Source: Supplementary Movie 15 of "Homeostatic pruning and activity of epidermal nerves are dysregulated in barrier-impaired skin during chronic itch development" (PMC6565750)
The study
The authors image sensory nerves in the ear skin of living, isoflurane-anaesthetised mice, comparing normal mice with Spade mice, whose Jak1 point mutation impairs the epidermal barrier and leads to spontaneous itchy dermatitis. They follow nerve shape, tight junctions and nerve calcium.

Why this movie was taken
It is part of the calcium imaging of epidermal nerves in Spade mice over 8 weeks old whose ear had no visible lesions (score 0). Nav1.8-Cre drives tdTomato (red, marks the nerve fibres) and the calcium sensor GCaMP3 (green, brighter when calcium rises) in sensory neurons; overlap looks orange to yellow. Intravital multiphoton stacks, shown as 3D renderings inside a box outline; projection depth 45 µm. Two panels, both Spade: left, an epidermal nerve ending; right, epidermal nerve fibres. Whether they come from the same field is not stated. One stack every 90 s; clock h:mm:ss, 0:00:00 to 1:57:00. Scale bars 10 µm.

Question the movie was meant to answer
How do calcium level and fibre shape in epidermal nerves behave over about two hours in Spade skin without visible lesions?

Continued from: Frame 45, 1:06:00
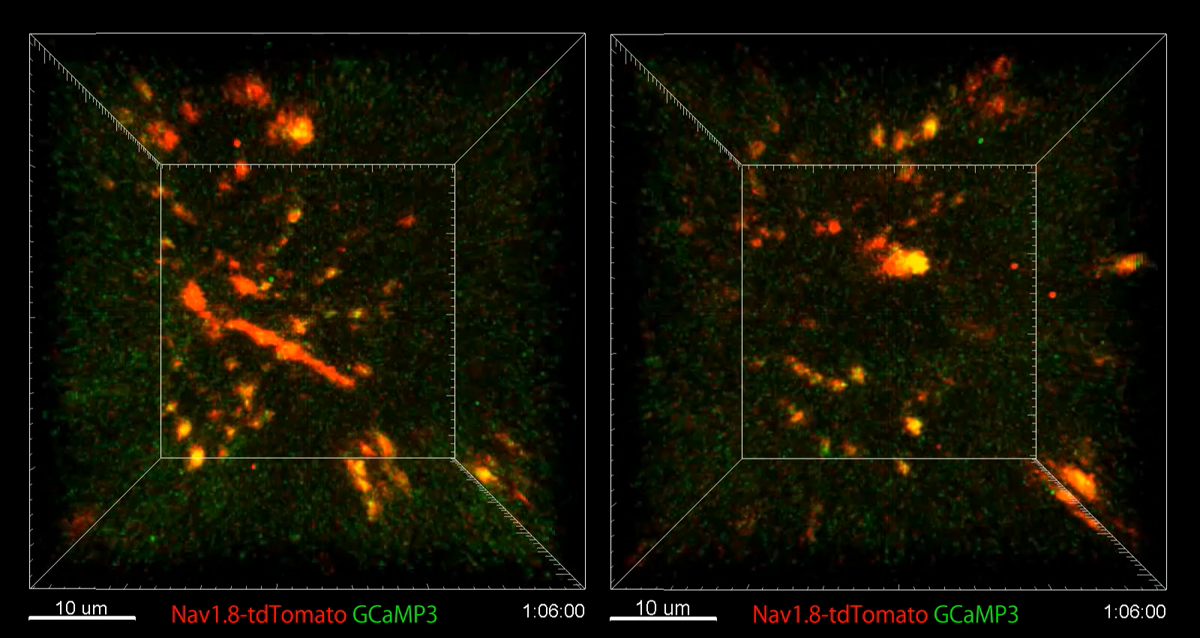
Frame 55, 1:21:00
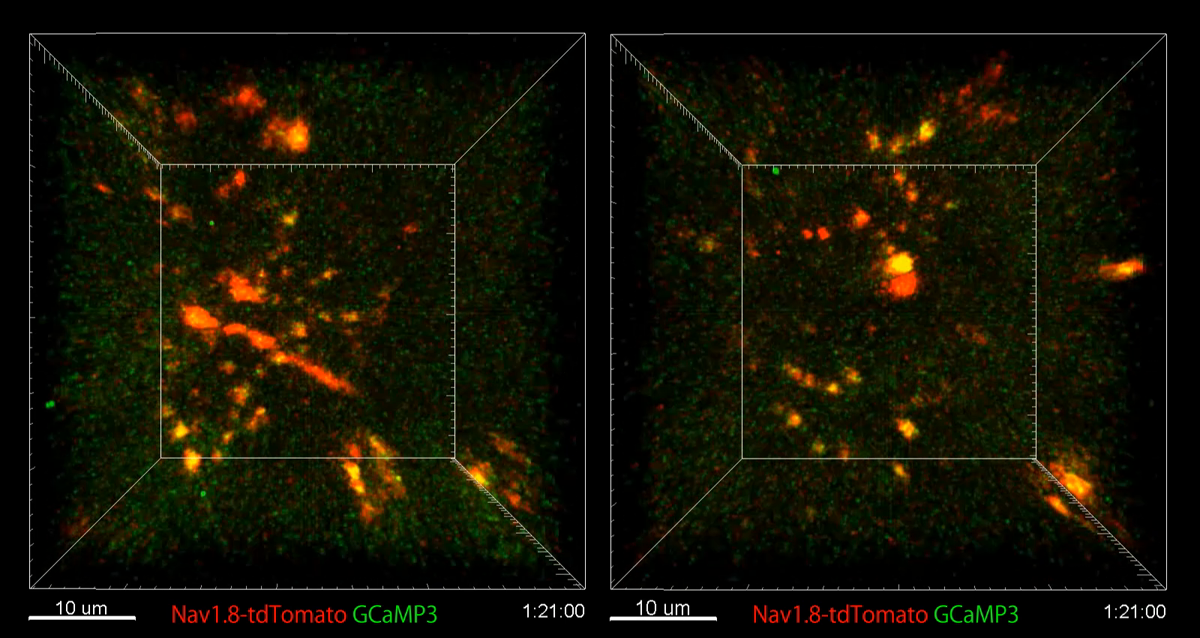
The nerve ending has a cluster of three calcium rises within five minutes, including the strongest yet. All are low through 1:10:30. At 1:12:00 GCaMP3 climbs by roughly 40–75% relative to tdTomato along the entire shaft and in the terminal bulb, and by 1:13:30 it is back at rest. At 1:15:00 the bulb and the short fibre alongside brighten while the shaft stays low. By 1:16:30 the rise includes the bulb and the nearer and middle shaft, but hardly the far end; the bulb keeps part of it at 1:18:00, and all are low by 1:19:30. This sequence suggests firing or channel opening that can start at the tip and recruit the shaft, and the short fibre's part makes a shared branch or stimulus more likely than coincidence. The bulb and shaft barely change shape as calcium peaks, so gathered material alone is a poor explanation.

A tdTomato-rich piece gathers beside the short fibre by 1:16:30 and joins it into a thicker cluster by 1:21:00, while the shaft thins mid-length. Calcium-triggered remodelling is possible, but earlier thinning reversed.

The GCaMP3-rich swelling lies against a distinct tdTomato-rich body again at 1:21:00, now on a different side, so overlap looks likelier than the fusion I considered, if it is the same partner.

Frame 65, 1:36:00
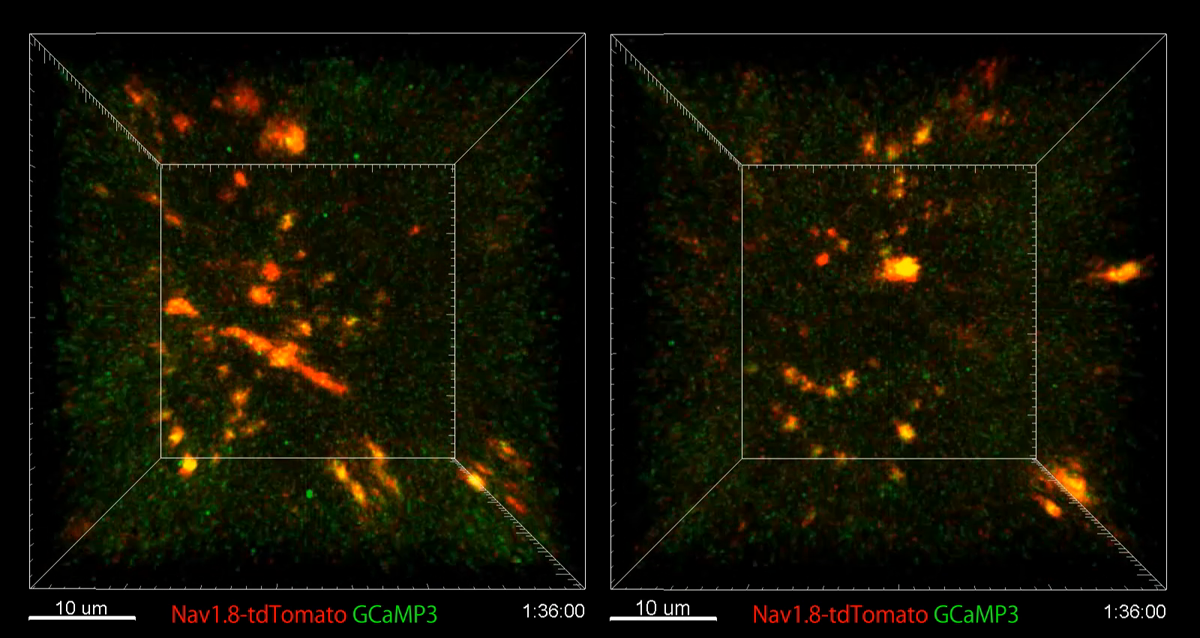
The ending's tip reconnects and separates again while two further calcium rises pass through it. The terminal bulb stretches toward the shaft and looks continuous with it at 1:24:00 and 1:25:30, then rounds up and withdraws, leaving a gap of about 4 µm at 1:31:30 to 1:34:30 that narrows to about 2 µm by 1:36:00. A faint tdTomato-positive patch lies in the gap, so a thin link may remain; this is retraction or possible pruning rather than proven severing. Beside it, the thick tdTomato-rich cluster compacts and resolves into two rounded pieces, suggesting similar beading.

At 1:28:30 GCaMP3 rises by about 15–35% along the shaft but not in the bulb. It is low by 1:30:00, when a mid-shaft bulge is putting out a tdTomato-rich side bud that is later drawn in. At 1:34:30 the whole shaft and the bulb brighten together, by about 30–45%, although the gap is at its widest, and most of this has faded by 1:36:00. Either calcium activity crosses an unseen link, or both parts answer the same stimulus. The bulge outlasts both rises, so it is trapped or gathered material rather than sustained calcium; a bead overlying the shaft remains possible.

The GCaMP3-rich swelling stays bright as its tdTomato-rich partner ceases to be distinct by 1:36:00. Fusion is possible, but earlier overlap was followed by a separate profile.

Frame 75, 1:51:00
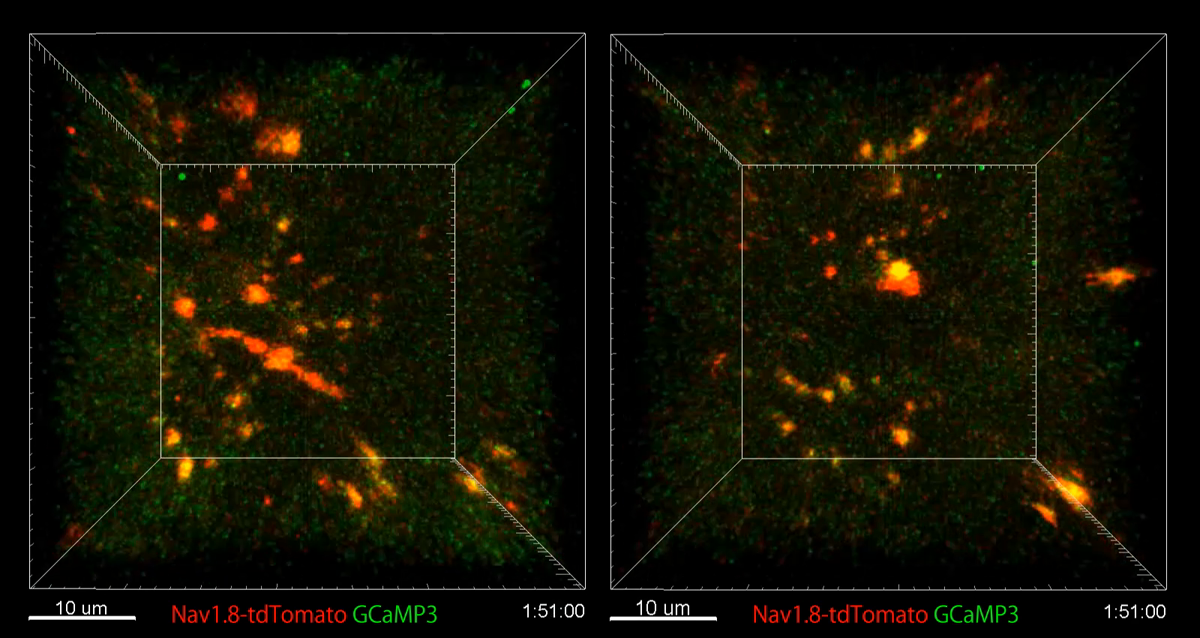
The nerve ending undergoes another broad calcium rise, again involving its shaft and terminal bulb. The mid-shaft bulge first bridges toward a neighbouring bead chain with a short side arm, clear from 1:37:30. At 1:40:30 GCaMP3 climbs by about 30–50% relative to tdTomato in the arm, bulge, shaft and bulb, and more weakly in the piece beside them; by 1:43:30 this has faded. Because the arm precedes the recorded peak, that peak did not trigger it, though an earlier rise may have. The arm then shortens, while the bulge remains, now tdTomato-dominated, so its swelling does not require high calcium. From 1:43:30 to 1:51:00 no comparable rise is recorded, so the activity is repeated but irregular.

The bulb stretches to meet the shaft at 1:48:00 and rounds up again by 1:51:00, so its last withdrawal was not lasting pruning. One of the rounded pieces beside it moves away, while the other stays, probably separating beads of a thin fibre.

The GCaMP3-rich swelling's tdTomato-rich partner is distinct again from 1:37:30, favouring overlap over fusion.

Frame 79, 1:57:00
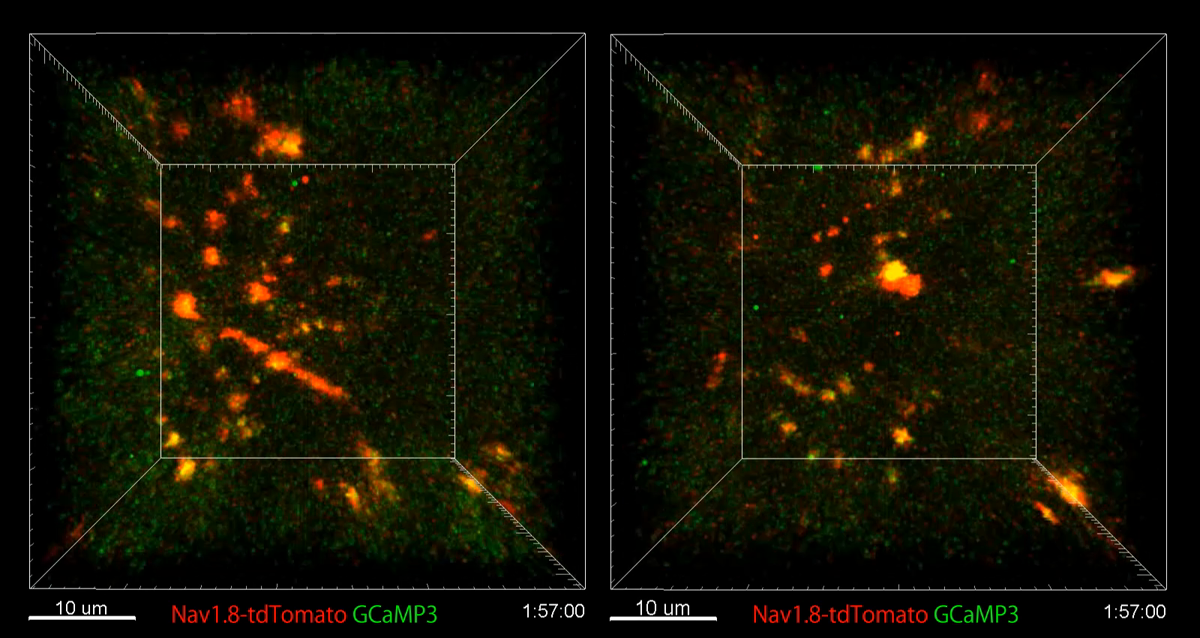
The nerve ending ends the recording still reshaping its tip, without another strong calcium rise. The terminal bulb remains separate from the shaft through 1:54:00, stretches into visible continuity by 1:55:30, then rounds up by 1:57:00, leaving a short tail pointing across a reopened gap. Repeated reconnection favours material shifting through a persistent thin link over pruning, though regrowth and contact remain possible. The mid-shaft bulge slims by 1:54:00, probably as its contents spread along the shaft. A new tdTomato-rich bead appears beyond the bulb by 1:52:30 and strengthens by 1:57:00, possibly cargo gathering in an otherwise unresolved branch.

The GCaMP3-rich swelling stays strong against its tdTomato-rich partner, so its signal remains unlike the ending's transients.

Over two hours, this lesion-free Spade ending shows more than ten recorded calcium rises, irregular in timing and reach, and reversible remodelling of its tip. Meanwhile about half of the tdTomato-positive fibre area around it is lost from view. The ending itself does not dim in tdTomato, so bleaching alone is a poor explanation; breakdown or drift in depth is likelier. Without normal skin here, none of this can be attributed to the weakened barrier.

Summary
Nav1.8 sensory endings lie among keratinocytes. Channel opening admits calcium, which brightens GCaMP3, while tdTomato reports fibre shape. At 0:00:00 one ending ran continuously from a hooked tip to the beaded fibres, with relatively low GCaMP3. Its calcium then rose and fell irregularly more than ten times, each rise mostly gone within 1.5–3 minutes. Moderate rises came at 0:07:30, 0:15:00 and 0:33:00–0:34:30, stronger ones at 0:54:00, 1:04:30 (mainly the tip), 1:12:00 (the largest), 1:16:30, 1:34:30 and 1:40:30. None of that size followed. Neighbouring bead chains did not brighten with it. The hook condensed into a bulb by 0:37:30, and a gap from the beaded fibres, seen from about 0:31:30, still remained at 1:57:00. The bulb repeatedly separated from the shaft and rejoined it, ending apart. Among the other fibres, a GCaMP3-rich swelling moved back and forth until about 0:45:00, then stayed with a tdTomato-rich partner, bright throughout. About half of the visible fibre area was lost in both panels, while the ending kept its tdTomato; breakdown or drift in depth fits better than bleaching alone.

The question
The movie answers this largely. In this Spade skin, calcium behaves differently between structures: the ending oscillates irregularly, with peaks 1.5 to about 12 minutes apart until 1:40:30, whereas the swelling stays GCaMP3-rich from 0:00:00 to 1:57:00. Some rises cover shaft and tip together (0:54:00, 1:12:00, 1:34:30, 1:40:30), some favour the tip (0:42:00, 1:04:30, 1:15:00) and some the shaft (0:21:00, 1:28:30). Fibre shape changes too: the hook becomes a bulb by 0:37:30, the bulb reconnects at 1:01:30, 1:24:00, 1:48:00 and 1:55:30, and the gap from the beaded fibres lasts. Pruning is plausible there but unproven. The authors describe the fibres in the other panel as fragmented, which fits their separate beads and gradual loss. Sampling every 90 s misses brief firing, and the GCaMP3-to-tdTomato balance is not absolute calcium. With no normal skin, barrier measure or itch readout here, the movie cannot say whether the impaired barrier causes this activity. In a companion movie, control nerves show fewer GCaMP3-rich stretches than Spade nerves, but the imaging depths differ; another companion movie shows local rises in pruned endings of normal skin too.

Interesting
1. The ending was already oscillating while still visibly connected (0:07:30, 0:15:00), so separation did not start the activity, but its largest rises came after the gap of about 0:31:30. It may keep a hidden link, or be a severed piece that still handles calcium. In cut sensory axons in culture, calcium settles after the cut and rises again only hours later (PMC8973397), unlike these repeated brief rises. Timing: fairly sure; meaning: unsure. Test: faster, higher-resolution imaging, laser cutting of single fibres in normal skin, and sodium-channel block.

2. Bulb and shaft rise together at 0:54:00 and 1:34:30 despite a visible gap. A short fibre beside the tip often joins (0:42:00, 0:46:30, 0:54:00, 1:04:30, 1:15:00, 1:16:30); it lies where one arm of the hook condensed by 0:28:30, so it is probably part of the same ending. A fine link, shared parent axon or local stimulus such as keratinocyte ATP could explain this. Moderately sure. Test: sparse labelling with a membrane marker, keratinocyte calcium imaging and purinergic blockers.

3. The GCaMP3-rich swelling moves, then pairs stably with a tdTomato-rich body. It could be a probing tip, an autofluorescent cell, or a fragment in a phagocyte; in adult zebrafish skin, Langerhans cells engulf axon debris (PMC10110399). Motion and pairing: fairly sure; identity: unknown. Test: label Langerhans cells, image reporter-negative mice and use spectral imaging.

